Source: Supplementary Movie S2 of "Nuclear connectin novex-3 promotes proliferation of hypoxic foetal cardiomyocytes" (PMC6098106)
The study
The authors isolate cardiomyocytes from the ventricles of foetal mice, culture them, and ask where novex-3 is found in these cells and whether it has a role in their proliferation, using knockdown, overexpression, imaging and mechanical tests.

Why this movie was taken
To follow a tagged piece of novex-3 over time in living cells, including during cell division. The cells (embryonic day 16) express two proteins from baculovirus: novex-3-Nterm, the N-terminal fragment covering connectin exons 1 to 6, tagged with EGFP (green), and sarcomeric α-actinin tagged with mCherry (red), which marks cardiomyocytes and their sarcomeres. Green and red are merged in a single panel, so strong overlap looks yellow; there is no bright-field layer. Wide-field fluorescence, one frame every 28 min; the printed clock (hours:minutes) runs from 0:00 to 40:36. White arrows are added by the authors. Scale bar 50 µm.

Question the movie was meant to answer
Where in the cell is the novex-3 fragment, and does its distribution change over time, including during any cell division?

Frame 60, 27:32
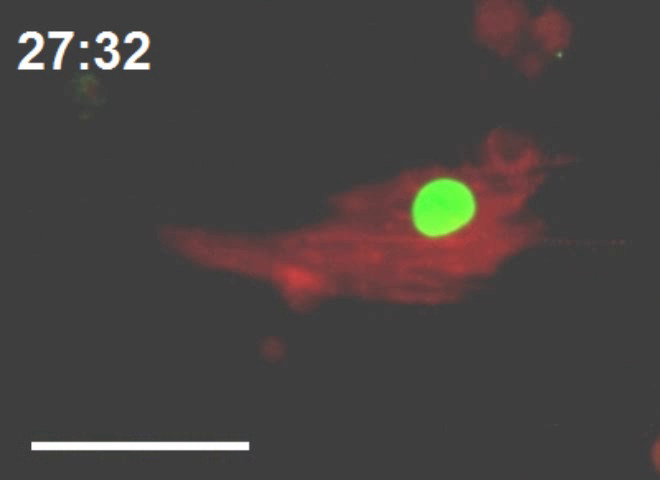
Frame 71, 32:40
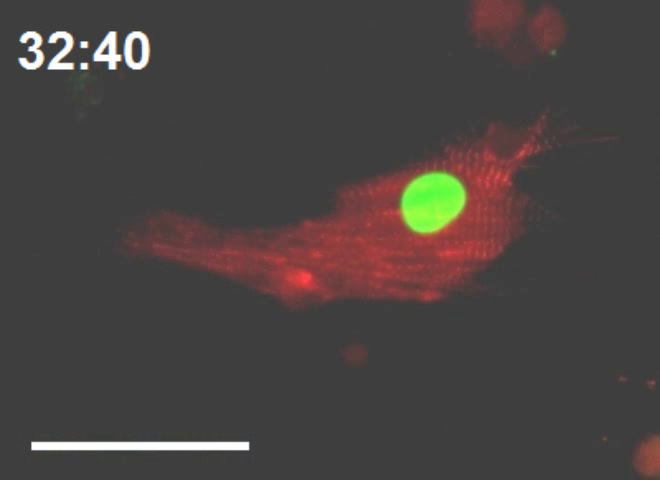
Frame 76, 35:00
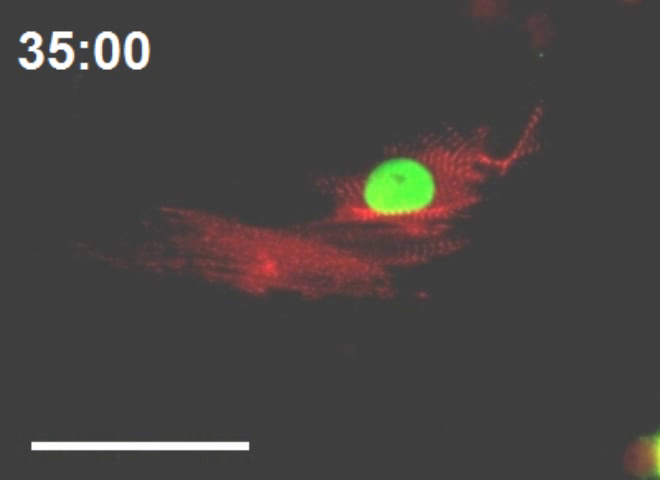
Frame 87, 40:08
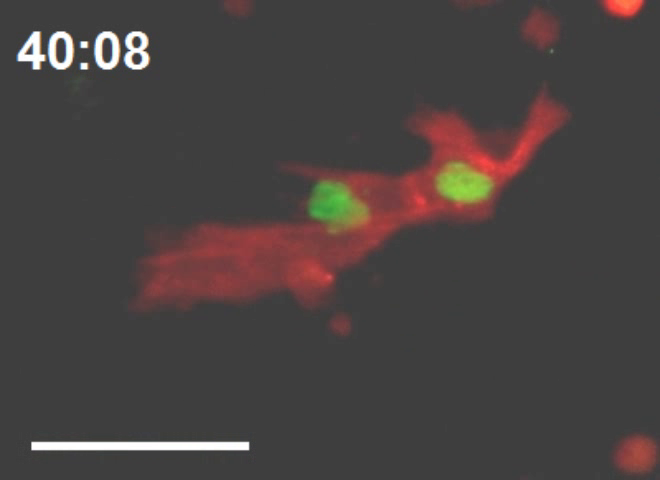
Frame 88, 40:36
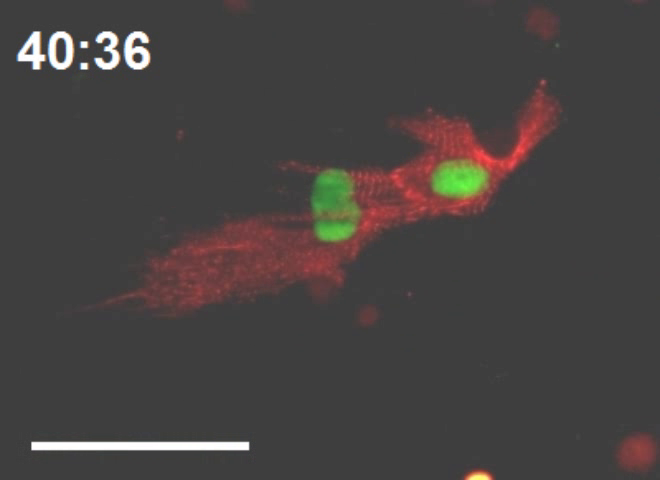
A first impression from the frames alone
Clear sarcomeric cross-bands are present 84 minutes after a mottled, unstriated mitotic view. Frames: α-actinin is mottled without visible striation at 39:12, yet by 40:36 closely spaced cross-bands fill much of the cytoplasm near one nucleus, while the far arm stays mostly dotted. The first assembly in this cell took hours: a single dotted row at 3:44, short registered bands at 5:36 and several bundles by 12:36. Established: cardiomyocyte division is usually accompanied by Z-disc disassembly. Inference: either pieces of myofibril survive and act as templates, or rebuilding is much faster than first assembly. Haze before and during division could have hidden intact bands.

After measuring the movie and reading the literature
Muscle stripes visible again soon after heart-cell division
In one filmed foetal mouse heart cell, muscle stripes that cannot be seen during division are visible again in the last frame, but blur and cell thickness could hide intact stripes in between, so the movie does not show how fast, or even whether, they were rebuilt.

The test that this finding most needs did not settle it: I could not show, in this one cell and one division, that the muscle stripes were really gone rather than hidden by blur and cell thickness.

Heart muscle cells that divide are known to loosen their contractile lattice and rebuild it afterwards. The first reader saw mottled α-actinin in mid-division (39:12) and cross-bands at 40:36, and proposed surviving fragments or unusually fast rebuilding.

The final bands are real. They lie about 1.6 µm apart between the daughter nuclei and near the upper arm, off the compression grid. A quarter of windows are striped at frame 88, against about 30% at frames 76 and 78 and none at frames 84 to 87. Their return is slightly incomplete: frame 88 scores just below all 11 interphase frames of equal sharpness.

The gap is the difficulty. Across 33 interphase frames, sharpness alone predicts the stripe score (r = 0.94). Frame 87 is no less striped than equally soft interphase frames, so its bands may already have been back. Frame 85, the clearest mitotic view, scores below 10 of 10 matched interphase frames, which favours real loss. However, interphase frames 81 and 82 are almost as low, and striated frames blurred to match and diluted for the brighter rounded cell give 0.015-0.025, which includes the observed 0.022.

The comparison with slow first assembly fails. Red saturates 31% of the measured box at the start and 0.5% by frame 17, and dotted rows appear within two hours. The paper adds that isolation disrupts sarcomeres, which redevelop in culture.

Loss during mitosis is nevertheless likely from outside evidence. The paper's fixed cells show disassembly beginning in prophase and no striation in metaphase and anaphase. Fan et al. reported the same in neonatal rat cells, with return from late telophase, and within an hour when mitotic exit was forced, without new protein synthesis. Here novex-3 fragment is back in two nuclei at frame 86 and bands are seen 56 minutes later, which is compatible with that account.

The source figure prints frames 83 to 87 but not 88, and the text read does not discuss reassembly. The other two movies show the same cell, so there is no replication. What remains new is at most an upper time limit in one foetal mouse cell. Seeding by old fragments is untested and would need confocal stacks every few minutes with photoconverted α-actinin.

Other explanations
1. Focus and thickness only, bands intact throughout (about 25%). For: r = 0.94 between sharpness and stripe score; blur plus haze predicts 0.015-0.025 at f85, observed 0.022; soft interphase frames also lose bands. Against: f85 below 10 of 10 matched frames; fixed mitotic cells lack striation. The haze factor assumes the extra red is unstriated, which real disassembly would also produce, so it does not separate the two.
2. Partial survival, with fragments as templates (about 20% as a contributor, not exclusive of the others). For: bands near the nucleus before division. Against: none can be followed through f84-87. Test needed: photoconversion; cannot be run here.
3. Rebuilding faster than first assembly (unsupported as a comparison). Saturation hid early bands, and early assembly is recovery from isolation, which the paper says disrupts sarcomeres.
4. Compression artefact at f88 (under 5%). A fine checkerboard exists at nuclear edges, but the bands are off the 8-px grid. Against me: in S3, where red is mixed with bright field, the peak finder recovered these bands poorly.
5. Non-sarcomeric α-actinin arrays (about 5%). Spacing of 1.6-2.0 µm and lateral registration favour Z-bands; there is no M-band or myosin marker.

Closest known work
Nearest, opened: PMC4467976, Fan et al. 2015. Same: α-actinin striation lost from prophase, diffuse brighter signal, return from late telophase/cytokinesis; reassembly within 1 h when mitotic exit is forced, independent of protein synthesis. Differs: neonatal rat; reassembly shown in fixed cells, the live example shows disassembly. Left as new: only a live upper bound in one foetal mouse cell, itself dependent on bands having been lost.
Opened: PMC8880351, human iPSC cardiomyocytes, sarcomere breakdown in M phase; no reassembly time in the passages read.
Not opened: PMC8489017 (zebrafish live imaging). Ahuja et al. 2004 seen only as a citation in the PMC7429587 listing.

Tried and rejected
My first draft said f85 had about half the stripe contrast that blur predicts; the direct test gives 0.022 against 0.025-0.042, and no deficit once haze is added, so that claim is withdrawn. Two whole-cell Gabor scripts returned no output; a smaller version ran. Mean line profiles pinned at the band limit. A first windowed scan admitted long periods and scored f88 at only 0.02; it was replaced, after seeing that result, by an interior-peak scan limited to 5.2-10 px, later run on all frames 50-88. Following old bands through mitosis was not possible at 28-min steps.

